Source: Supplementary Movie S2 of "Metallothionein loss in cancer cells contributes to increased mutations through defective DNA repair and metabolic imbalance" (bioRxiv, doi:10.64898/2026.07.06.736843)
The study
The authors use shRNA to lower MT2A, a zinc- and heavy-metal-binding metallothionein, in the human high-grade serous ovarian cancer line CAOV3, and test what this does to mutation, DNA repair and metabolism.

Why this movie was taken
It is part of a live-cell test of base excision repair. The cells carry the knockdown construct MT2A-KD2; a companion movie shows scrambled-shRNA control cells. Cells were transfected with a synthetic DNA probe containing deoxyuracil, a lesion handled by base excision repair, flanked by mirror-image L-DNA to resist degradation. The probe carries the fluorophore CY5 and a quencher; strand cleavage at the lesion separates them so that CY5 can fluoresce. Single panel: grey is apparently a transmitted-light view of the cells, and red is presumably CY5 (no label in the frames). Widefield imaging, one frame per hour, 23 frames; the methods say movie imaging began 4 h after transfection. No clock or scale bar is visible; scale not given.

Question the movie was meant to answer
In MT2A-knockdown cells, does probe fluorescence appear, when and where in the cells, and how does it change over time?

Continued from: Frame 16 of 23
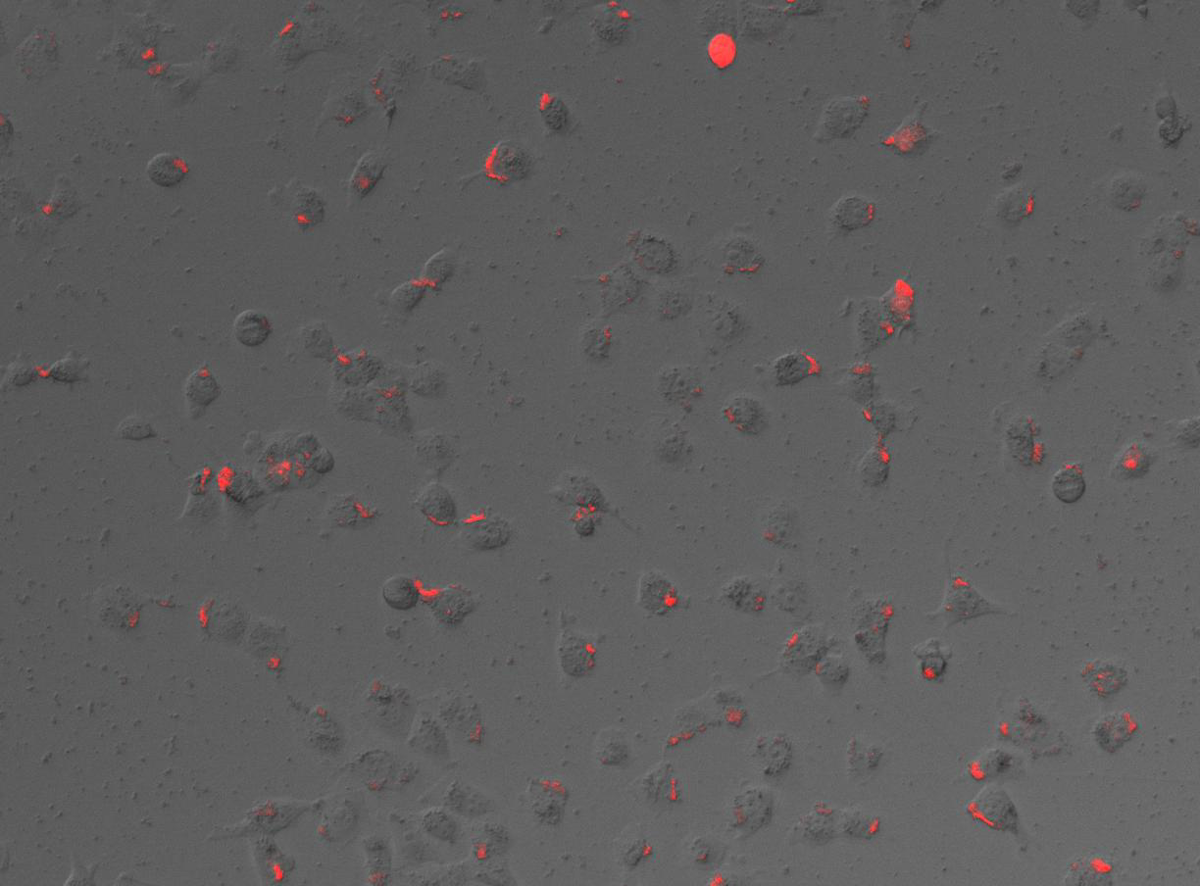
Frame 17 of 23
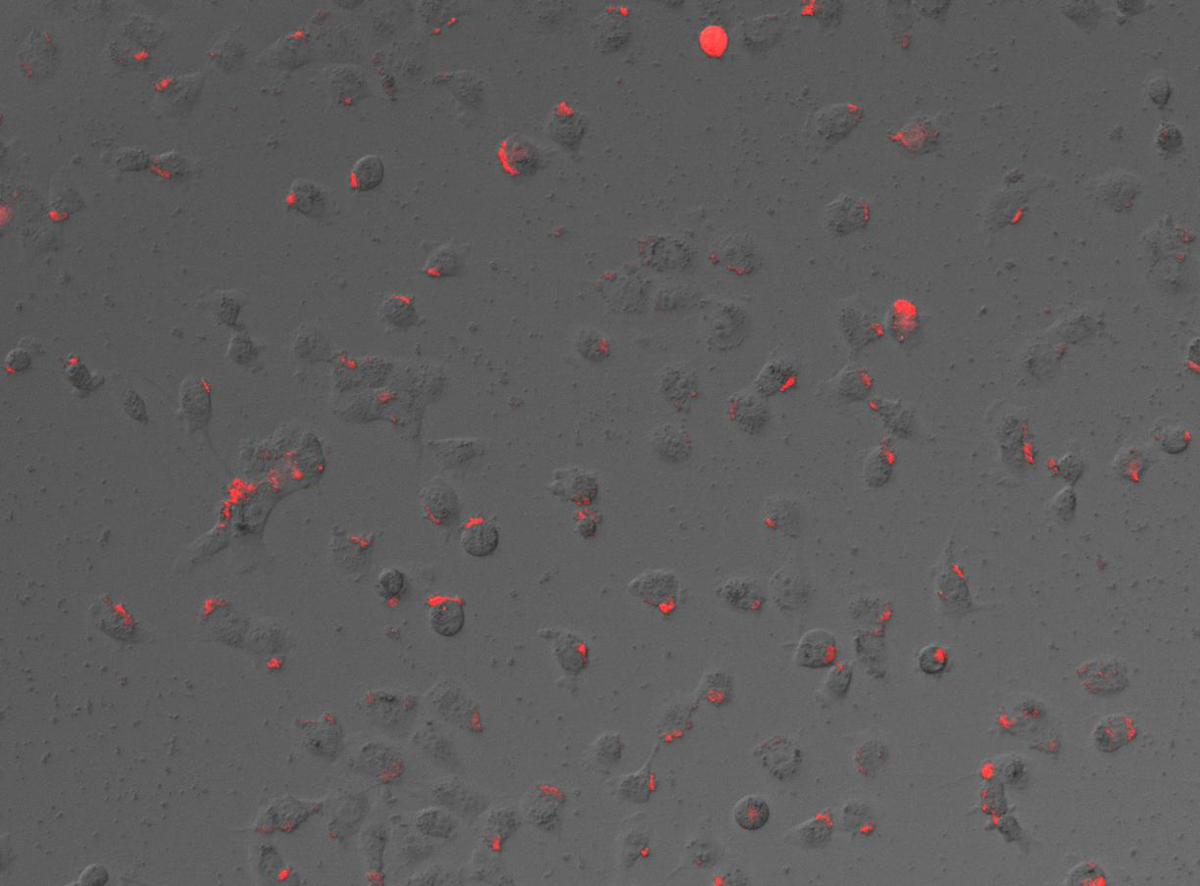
The cells are passing edge-bound CY5 to their daughters, about 20 h after transfection. Toward the left, the pair that shared signal at its junction has apparently separated, and each cell keeps a clump on the side facing its partner, so probe gathered at a division site can be split between both. Near the right edge, a round cell with a metaphase-like bar apparently became two cells, with most signal on one. Another, left of centre, left two nearly dark daughters. Where the clump sits at division probably determines who inherits it.

Several capped cells have newly rounded, likely for mitosis, without their signal spreading. One at the lower edge differs: its compact CY5 patch lies over a metaphase-like bar in mid-cell. It could sit on top of the cell or among the chromosomes, and this view cannot separate them. On the left, neighbouring cells have drawn into a continuous, spread island with CY5 clumps along their contacts, so heavy probe loading does not prevent adhesion.

No new cell in full view clearly filled. The filled spindle-shaped cell has compacted again, keeping both cap and haze, while the long-filled cell above it stays flat as its granular haze fades. The saturated cell near the top remains compact and undivided after two hours, which makes death more likely than mitosis.

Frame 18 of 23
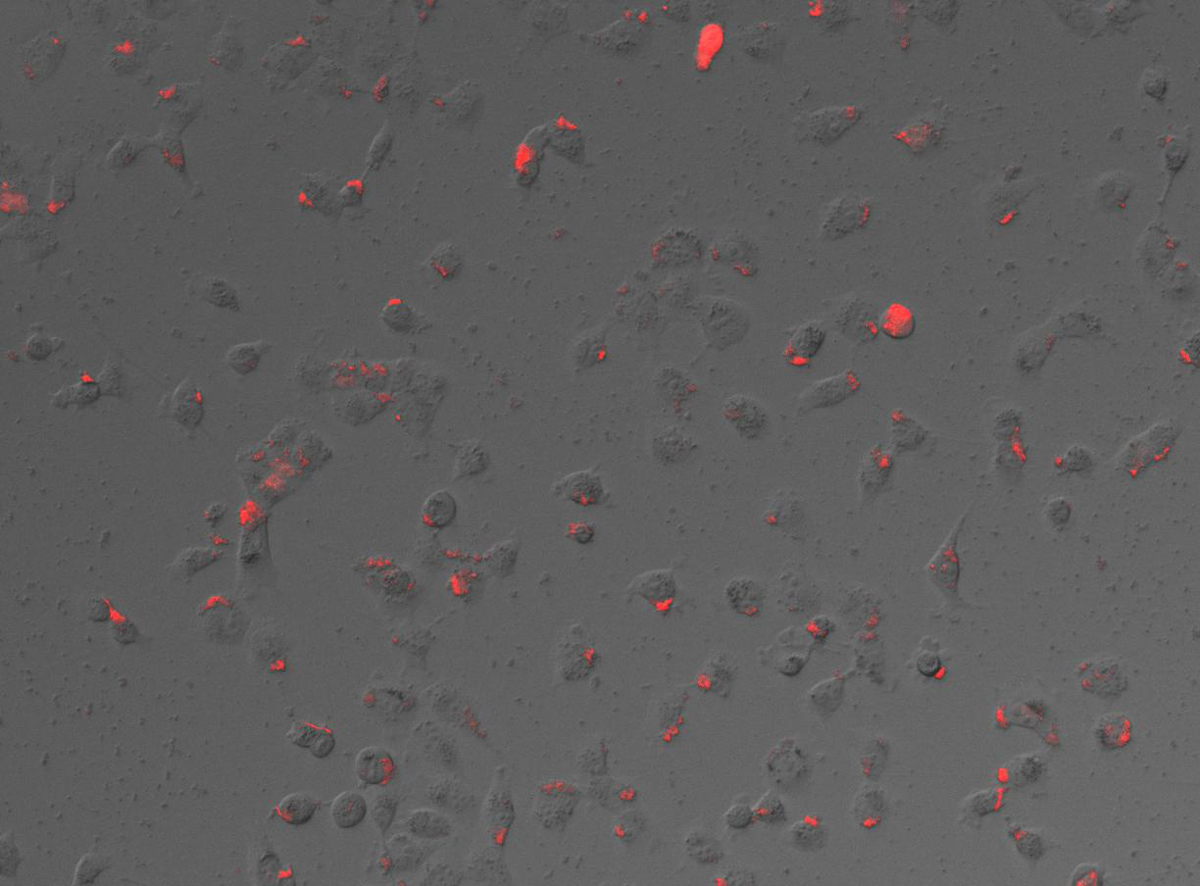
The saturated cell near the top is apparently alive at about 21 h after transfection: it has gone from round to club-shaped, with a tapered extension. This weakens my last note's lean toward death, although a dying cell can also be deformed. The filled spindle-shaped cell at the upper right did the reverse, rounding up while its cap and weaker haze became bright signal across most of its outline. Rounding thickens the cell and stacks its signal, and mitosis could also mix any nuclear probe into the cytoplasm, so this need not mean new cleavage. Renewed endosomal release or early death remains possible. The long-filled cell above it stays flat with faint granular haze.

Other cells continue to divide without filling. Right of centre at the lower edge, the metaphase-like cell apparently became two, and the patch that lay over its middle is now mainly on one daughter, still compact. This favours bound or enclosed probe rather than free fragments. At the upper left, a capped round cell apparently left daughters joined by a thin thread, with the clump on one.

In the two left-hand islands, CY5 now forms more puncta and patchy haze over the cell bodies. This could be vesicles moving inward or signal brought over the cells as they rearrange, but is not clearly nuclear.

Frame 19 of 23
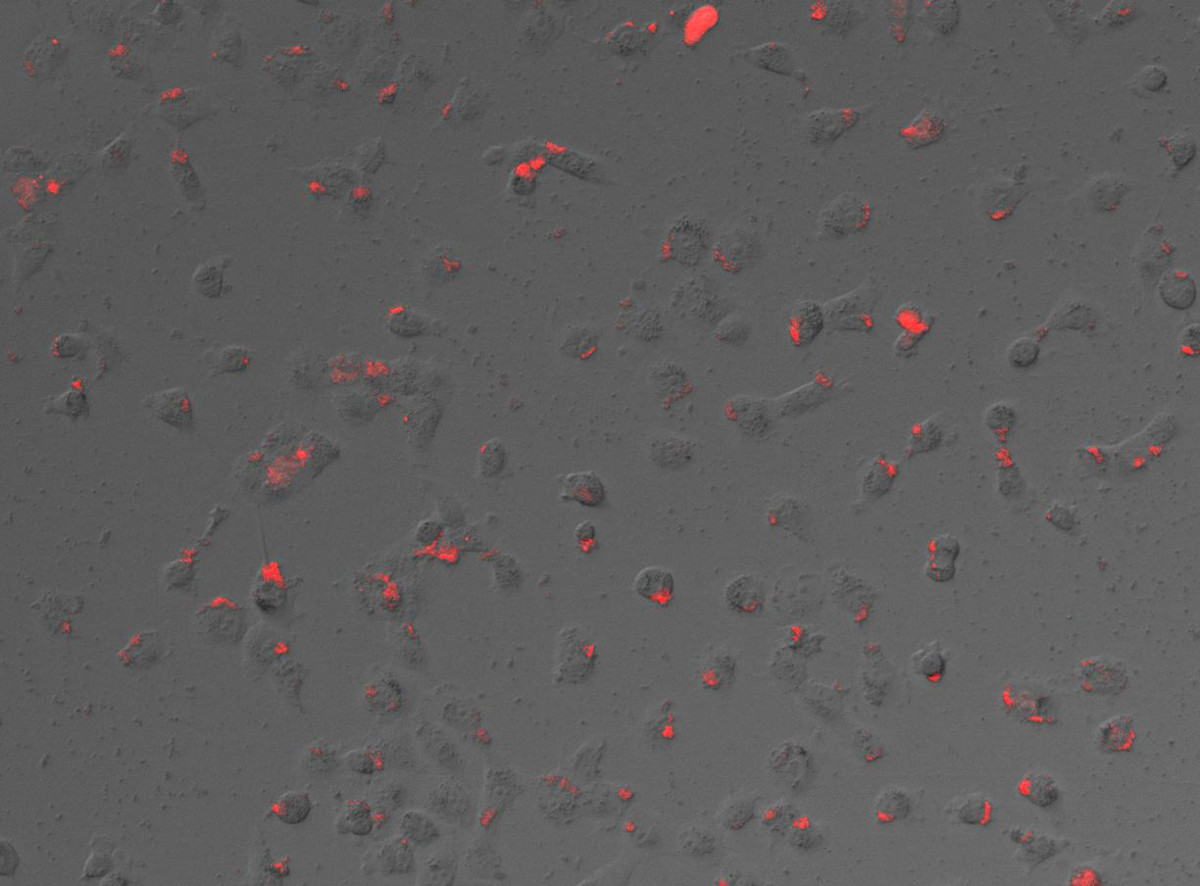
The cells' movement is now dragging edge-bound CY5 around, about 22 h after transfection. The heavily loaded cell below the lower left-hand island has pulled away, leaving a thin tether, and its clump sits at the tether's base. Beads on migrating Dictyostelium cells stay still over the substratum while the cell moves on (PMC12849310), so complexes stuck to the surface could end up at such a trailing side; vesicles gathered at the rear are an alternative.

The filled spindle-shaped cell at the upper right, round an hour ago, is now pinched: a bright lobe joins a smaller lobe with only grainy signal. This fits division just after mitotic rounding, with most probe on one side, and favours last hour's whole-cell brightness being mostly stacked or redistributed signal rather than new cleavage. Unequal fragmentation remains possible. In the upper left-hand island, puncta partly encircle a dark oval, perhaps vesicles around a nucleus, while haze persists in the lower island.

Right of centre, a long-tailed spindle cell has apparently rounded and pinched into a dumbbell, with CY5 at its edge and waist. The saturated top cell is now oval, undivided and undimmed, so its fate remains unresolved.

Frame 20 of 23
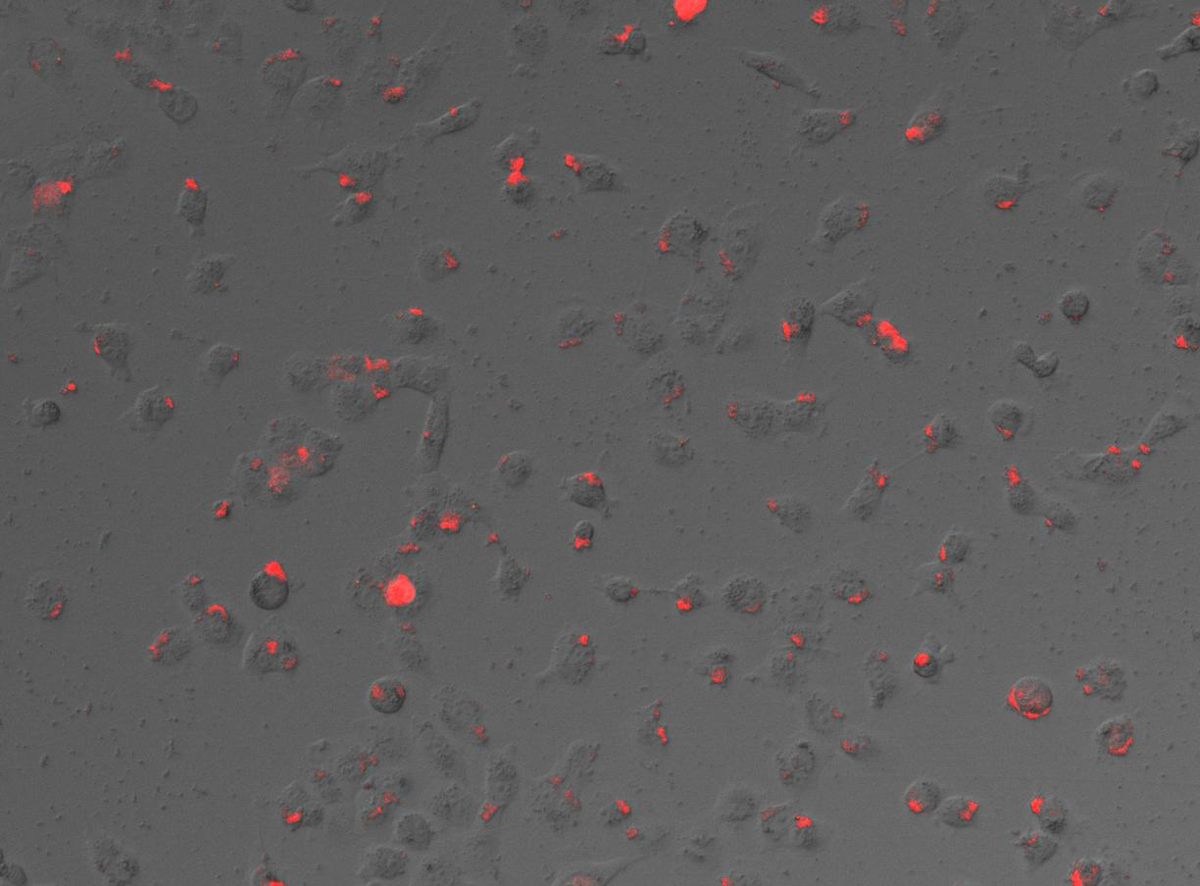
One cell now gives a strong but ambiguous hint of CY5 in a nucleus, about 23 h after transfection. Below the two left-hand islands, a spread cell that held a patchy, curved clump an hour ago now has a saturated, sharply rounded disc, while its granular margin stays mostly dark. Endosomal rupture could let probe enter the nucleus, where UNG and APE1 could cut it. However, the disc covers about as much area as the whole saturated cell near the top did when it first filled, so a filled cell or dying fragment lying on top is a serious alternative. The signal alone does not identify the nuclease.

The formerly tethered cell has rounded, probably for mitosis, yet its clump remains a cap. The dumbbell cell right of centre has apparently divided, leaving signal mainly near the daughters' contact, while another division farther right left a nearly dark pair. At the upper right, the pinched, filled spindle-shaped cell has drawn out against a neighbour with two bright patches along its length, so its distribution keeps changing with shape; whether it has divided is unclear. The saturated top cell is partly out of view, leaving its fate unresolved.

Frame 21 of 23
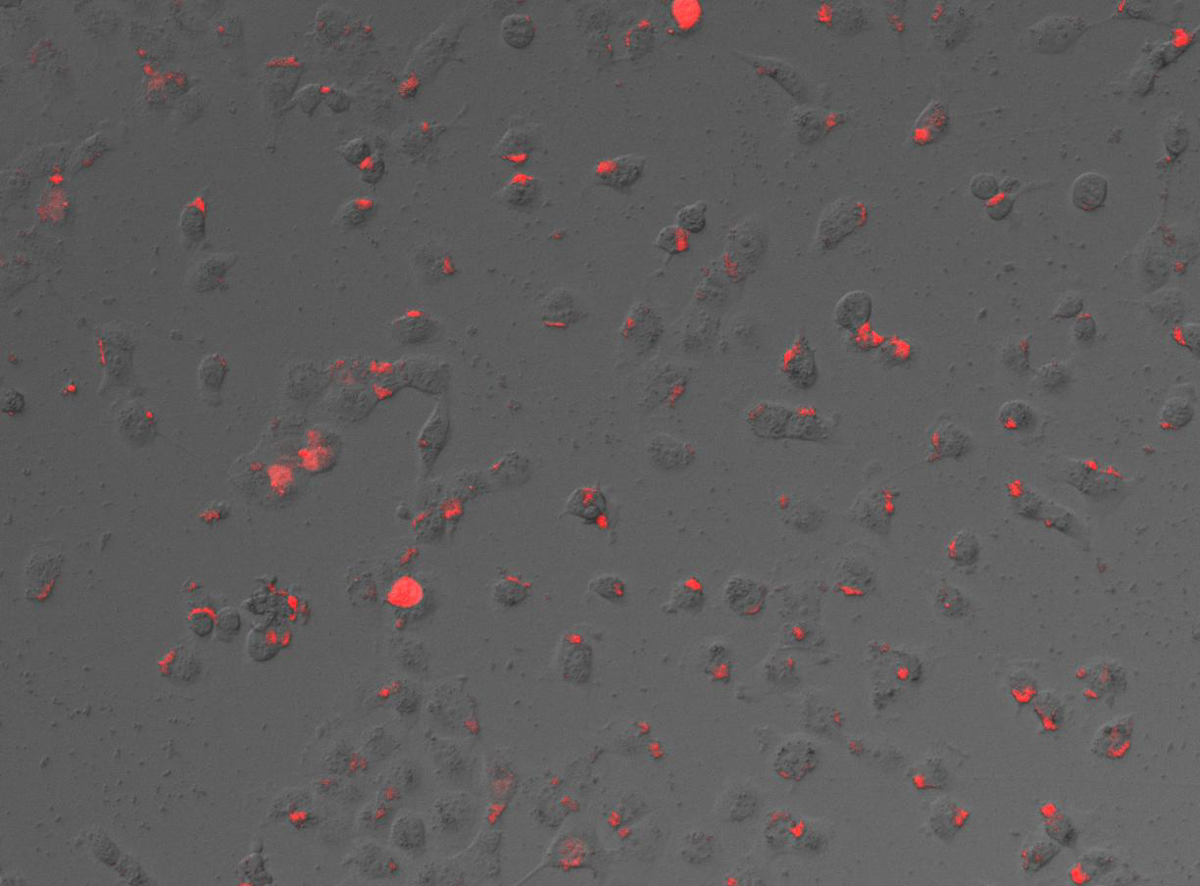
The cells with interior CY5 are gaining signal quickly at about 24 h after transfection. The saturated disc below the left-hand islands has persisted and enlarged slightly, so it was not a passing focus effect. In the lower of those islands, patchy haze in two neighbouring cells has brightened and become more compact. Endosomal release followed by cleavage and nuclear accumulation could explain this, but the ragged outlines also fit clustered perinuclear vesicles.

The formerly tethered, rounded cell offers a contrast. It is now apparently dark and lobulated, with its cap broken into scattered edge clumps. This resembles blebbing, perhaps death during mitosis, though overlapping cells could look similar. If it is dying, early death alone does not make a cell fill with CY5.

Edge-bound probe still follows division: a round, rim-labelled cell toward the lower right apparently left clumps on both daughters, while a dividing cell at the upper right left most on one.

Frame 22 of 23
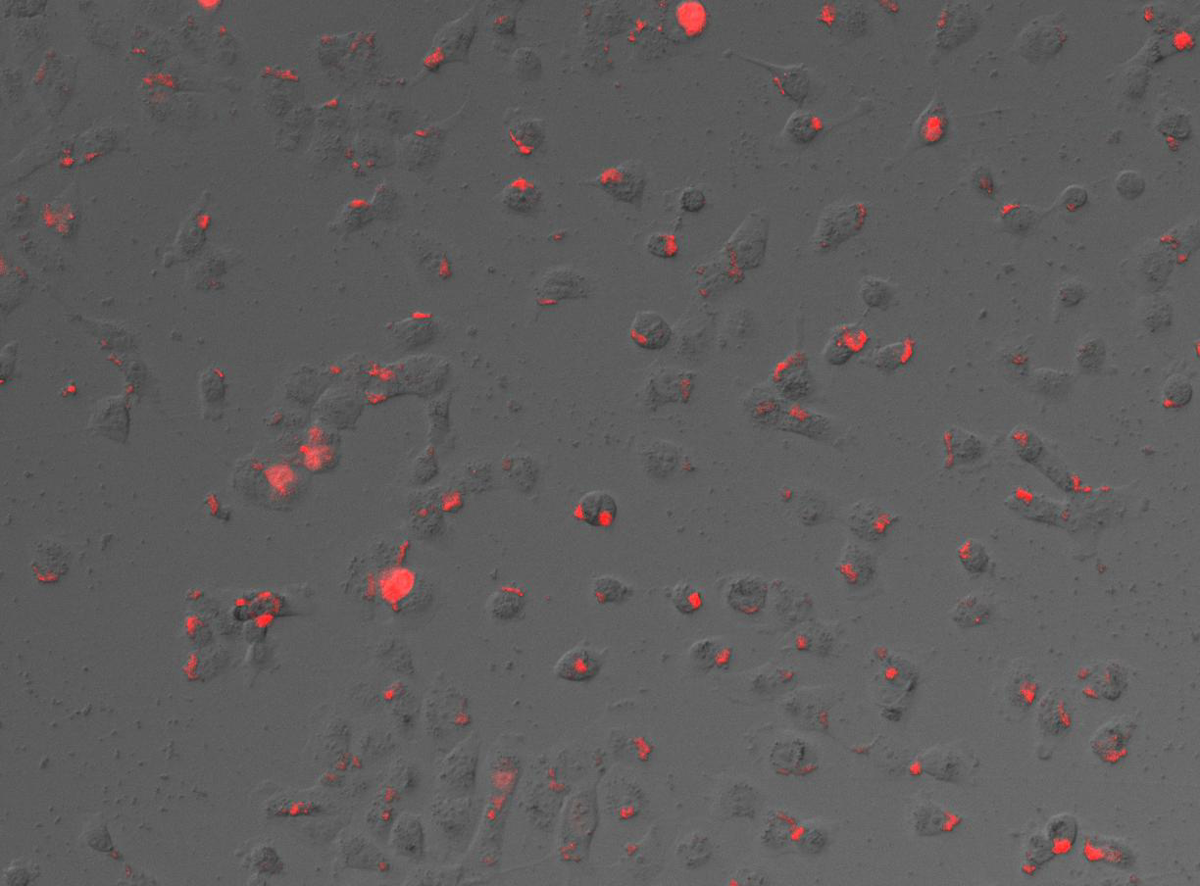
The cells with interior CY5 have kept it for another hour, about 25 h after transfection, so this is retained probe or continuing release rather than a flash. Below the left-hand islands, the saturated disc has enlarged and become less regular, with fuzzy edges and a slightly paler round patch inside. This weakens last hour's purely nuclear reading: probe may be packed around a nucleus, perhaps in addition to some within it, though saturation limits the distinction. The two hazy neighbours in the lower island stay bright. Along the lower edge, interior haze brightened in one elongated cell but faded in another.

In the centre, two CY5 clumps now sit on opposite sides of a rounded body with a line across its middle. It looks like a dividing cell, but a capped cell and a small round companion with its own clump were separate two hours ago and had come together by about 24 h. The line may therefore be the boundary between two cells pressed together, and the two clumps probably have different origins. Elsewhere, a nearly bare round cell toward the upper right apparently left two nearly dark daughters. The lobulated cell is now compact and ringed by clumps, still without filling; death remains likely but unproven.

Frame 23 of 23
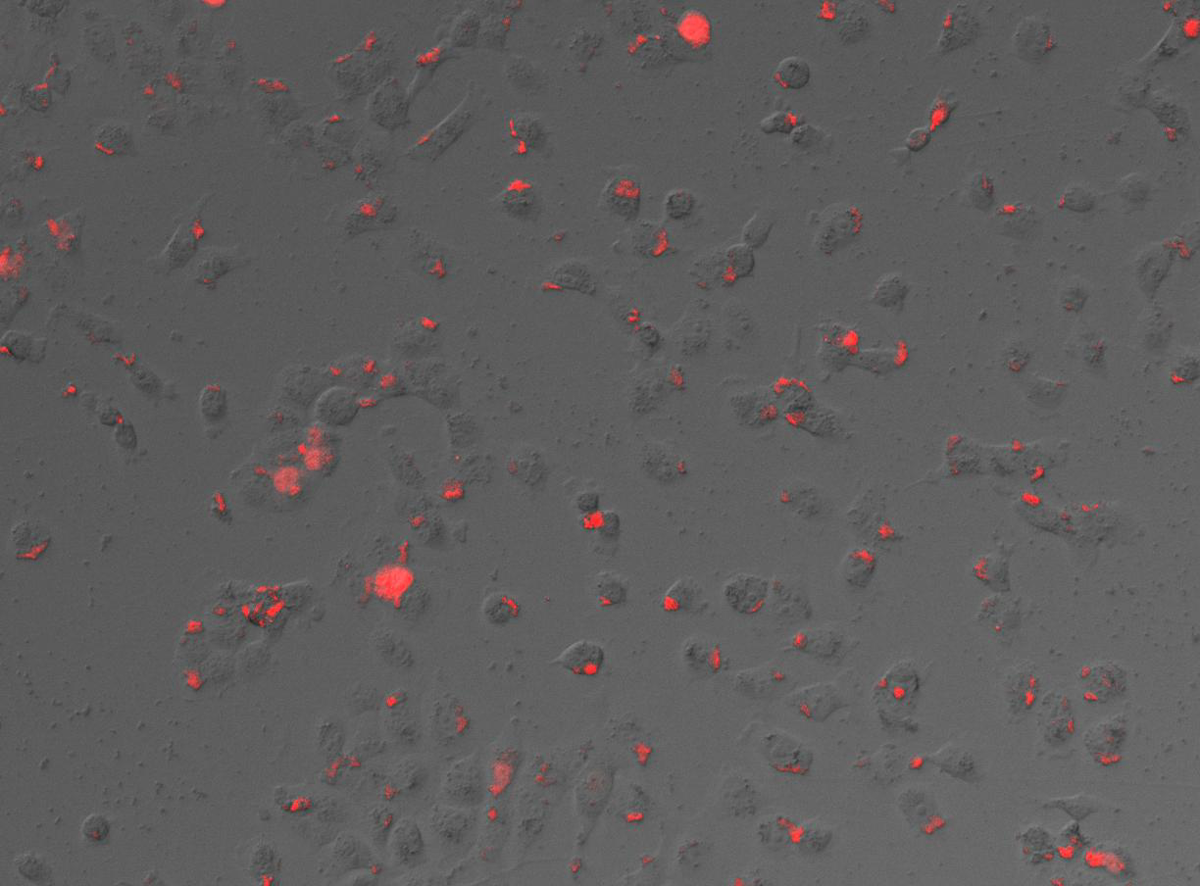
The cells end the movie, about 26 h after transfection, with two lasting CY5 patterns: edge clumps in most, and interior signal in a few. Below the left-hand islands, the saturated patch is now broader and ragged, which fits probe packed around the nucleus better than a sharply bounded nuclear pool. The two hazy neighbours keep grainy, rounder interior signal, possibly nuclear or perinuclear.

The rounded central body is again two bodies, with the clumps now merged at their junction. This could be division, or simply the capped cell and its small companion moving apart, so it is not good evidence on inheritance. The long-filled upper-right cell has pinched into two bodies, with most CY5 in one, suggesting division or unequal fragmentation. If it is division, a cell can survive some 17 h after filling. The lobulated cell now looks flatter and rejoined to its island, so my death reading is weaker. The saturated top cell remains round and bright.

Probe fluorescence therefore appears within hours in MT2A-depleted cells, mostly outside any clear nucleus. Judging repair capacity needs the scrambled control and an uncleavable probe.

